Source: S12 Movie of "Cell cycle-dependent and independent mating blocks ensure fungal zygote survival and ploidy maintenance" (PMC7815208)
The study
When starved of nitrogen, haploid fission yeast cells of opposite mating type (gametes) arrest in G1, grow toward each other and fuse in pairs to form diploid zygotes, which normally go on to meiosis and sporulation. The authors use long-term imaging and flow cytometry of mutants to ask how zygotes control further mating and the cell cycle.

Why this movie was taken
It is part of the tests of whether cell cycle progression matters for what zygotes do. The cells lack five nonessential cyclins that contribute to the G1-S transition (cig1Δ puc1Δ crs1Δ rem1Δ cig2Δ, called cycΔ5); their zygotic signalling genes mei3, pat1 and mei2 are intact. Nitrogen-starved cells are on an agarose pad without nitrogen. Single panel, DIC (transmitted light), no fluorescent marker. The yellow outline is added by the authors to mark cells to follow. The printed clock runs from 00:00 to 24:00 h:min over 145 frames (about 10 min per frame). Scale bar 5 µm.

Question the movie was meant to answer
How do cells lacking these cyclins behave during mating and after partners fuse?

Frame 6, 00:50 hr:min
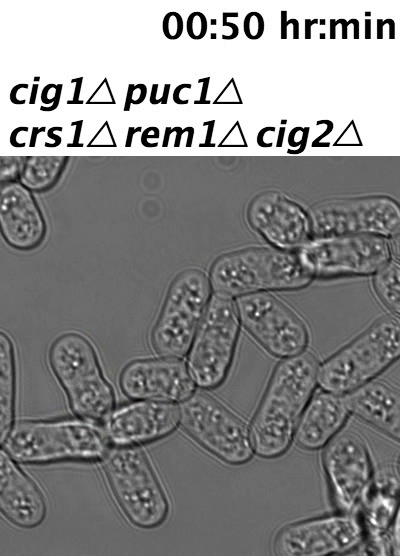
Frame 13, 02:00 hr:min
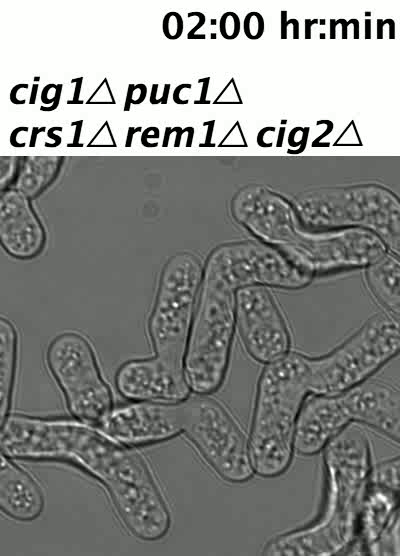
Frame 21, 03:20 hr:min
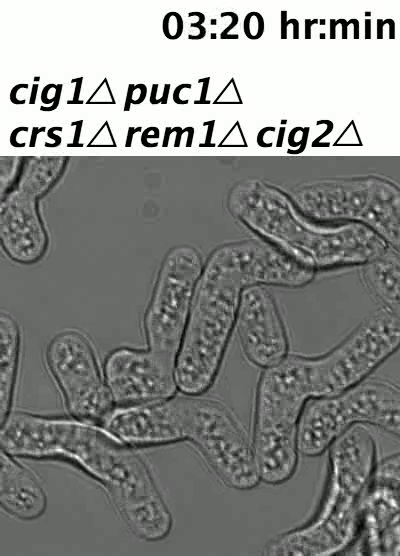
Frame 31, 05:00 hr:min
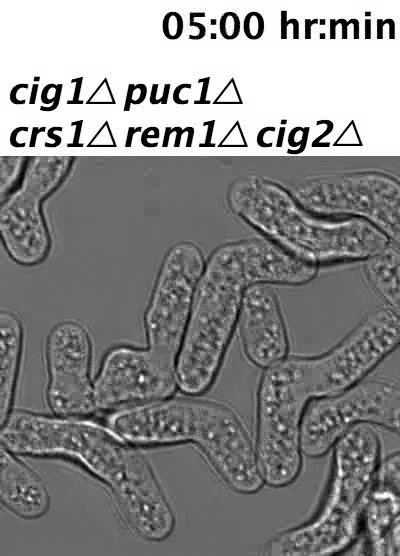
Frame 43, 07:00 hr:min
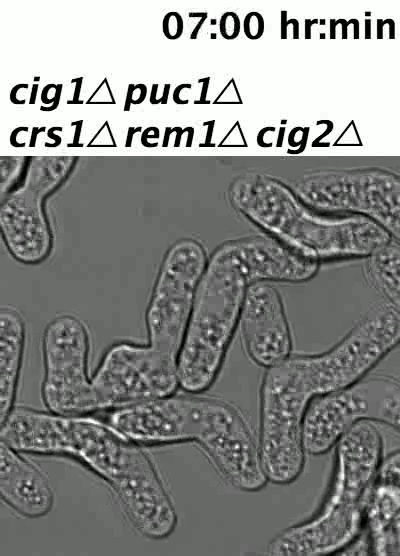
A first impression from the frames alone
A zygote with intact mei3, pat1 and mei2 mates again and becomes a three-parent cell. Seen: the first two partners join at about 01:20-01:30. Their side arm then grows onto the third gamete, the boundary fades at about 05:20-05:40, and by about 06:00 granular cytoplasm fills a widening neck that stays open to 24:00. Known: Mei3-Pat1-Mei2 normally stops zygotes from mating. Inference: when the G1-S cyclins are missing, the zygotic signal alone is sometimes too weak or too late, so cell cycle progression probably acts as a second layer of the block. The delay of about four hours also suggests a block that leaks or sets in slowly, rather than one that was never engaged.

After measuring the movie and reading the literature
Yeast zygote lacking G1-S cyclins mates again
In one of about five clearly visible zygotes, a yeast zygote lacking five cell-cycle cyclins joined a third cell a few hours after forming, which is exactly the event the authors outlined, pictured and counted (about 4% of such zygotes).

Three tests the claim needs cannot be run on this movie: cytoplasmic mixing, cell cycle state and Mei2/Mei3 signal. There is only DIC.

Fission yeast zygotes normally stop mating once two gametes have fused. In this movie of cells lacking five G1-S cyclins, one of about five clearly visible zygotes, the outlined one, takes in a third cell. The event is visible, but it is what the authors made the movie to show.

The first two partners fuse at about 01:20-01:30. The zygote touches the third gamete at about 02:40-03:00. The boundary is traceable to about 04:30, ambiguous from 04:50 and no longer seen by about 05:40; afterwards the cell looks continuous to 24:00. A touching, unfused neighbour keeps a sharp boundary in the same frames. An automatic boundary score failed to detect the opening, so its timing rests on reading images.

One part of the first reading needs correcting. Before contact (f11-18) the arm tip, the rear end of the same cell and the neighbour's far edge all move left by 15-22 pixels, while the third gamete stays still and the cell does not lengthen. At a second height the tip moves slightly more than the rear, so some reshaping is possible. After contact (f20-36) the arm does extend, by about 2.1 µm with the rear fixed. The four-hour interval therefore mixes access, growth and wall opening, and does not show a slow or leaky block.

The genotype is in no other movie I opened. Zygotes that lack the cyclins and the mei3-pat1-mei2 genes plainly join others in S13; I did not see this with Mei2 restored, or in wild type, in the frames sampled. Such small fields could miss a rate of about 4%.

The paper reports the result in full. Fig 6E shows these cells and Fig 6F gives 3.92% against none in wild type; the text concludes that rapid G1 exit is needed even with intact signalling. Fig 7 shows a separate Mei2 block: 33.95% without Mei2, 3.85% with it, in zygotes that remain largely in G1 (S6 Fig). So the layered block is the paper's model (Fig 8). The first reader's variant, a weak or late signal, is untested.

Wild type was imaged separately and this mutant clumps, so opportunity for contact is not matched. What is left as new is one cell's timing and displacement, a minor detail.

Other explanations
1. DIC overlap without fusion, about 0.05. For: no cytosolic marker, blocky compression, automatic boundary score failed. Against: contour continuous around the notch and no boundary for 18 h, while an unfused contact stays sharp.
2. Zygotic Mei3/Mei2 signal too weak or too late in this cell (first reader), about 0.15 as main cause. For: not excluded, and Mei2 is a strong separate block (Fig 7). Against: no reporter; nothing in the movie measures the signal.
3. Slowly setting or leaking block, from the four-hour delay, about 0.15. Against: contact came about 80-90 min after first fusion and largely by displacement; the remaining roughly 2-2.5 h is contact to opening. The delay cannot separate a leak from a block never engaged.
4. Near-simultaneous three-way mating, about 0.07. Against: clear gap to about f14-16 and the gamete's outer edge does not move before contact.
5. Crowding or pushing supplies the third partner, about 0.4 as contributor, low as sole cause. For: the neighbour and the zygote move together, and the strain clumps. Against: other touching cells in the field do not join.

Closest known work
PMC7815208 (opened), the source paper: same cell, same phenotype, same conclusion, with frequencies. Left over as new: only the frame-by-frame timing of this one cell and its displacement before contact. The paper credits refertilisation of mei3Δ and mei2Δ zygotes to earlier work (its ref 4), which my searches did not return and I did not open. PMC4411289 (opened, selected passages): cyclin deletions in zygotic meiosis; asci with more than four spores in rem1Δ crs1Δ attributed to abnormal meiotic divisions; no refertilisation in the passages read. PMC8789285 and PMC3718343: openings only.

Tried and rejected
An automatic straight-line boundary score across the second neck failed: granule texture inside the zygote scored as high or higher, so it could not time the opening. The fixed first-fusion kymograph was of little use after f16 because a moving cell boundary entered the line. Reading only the arm tip suggested about 2 µm of pre-contact growth; tracking both ends and a neighbour showed mostly translation. Not run because not possible here: cytosolic mixing, DNA content and Mei2/Mei3 reporters, crowding-matched wild type.

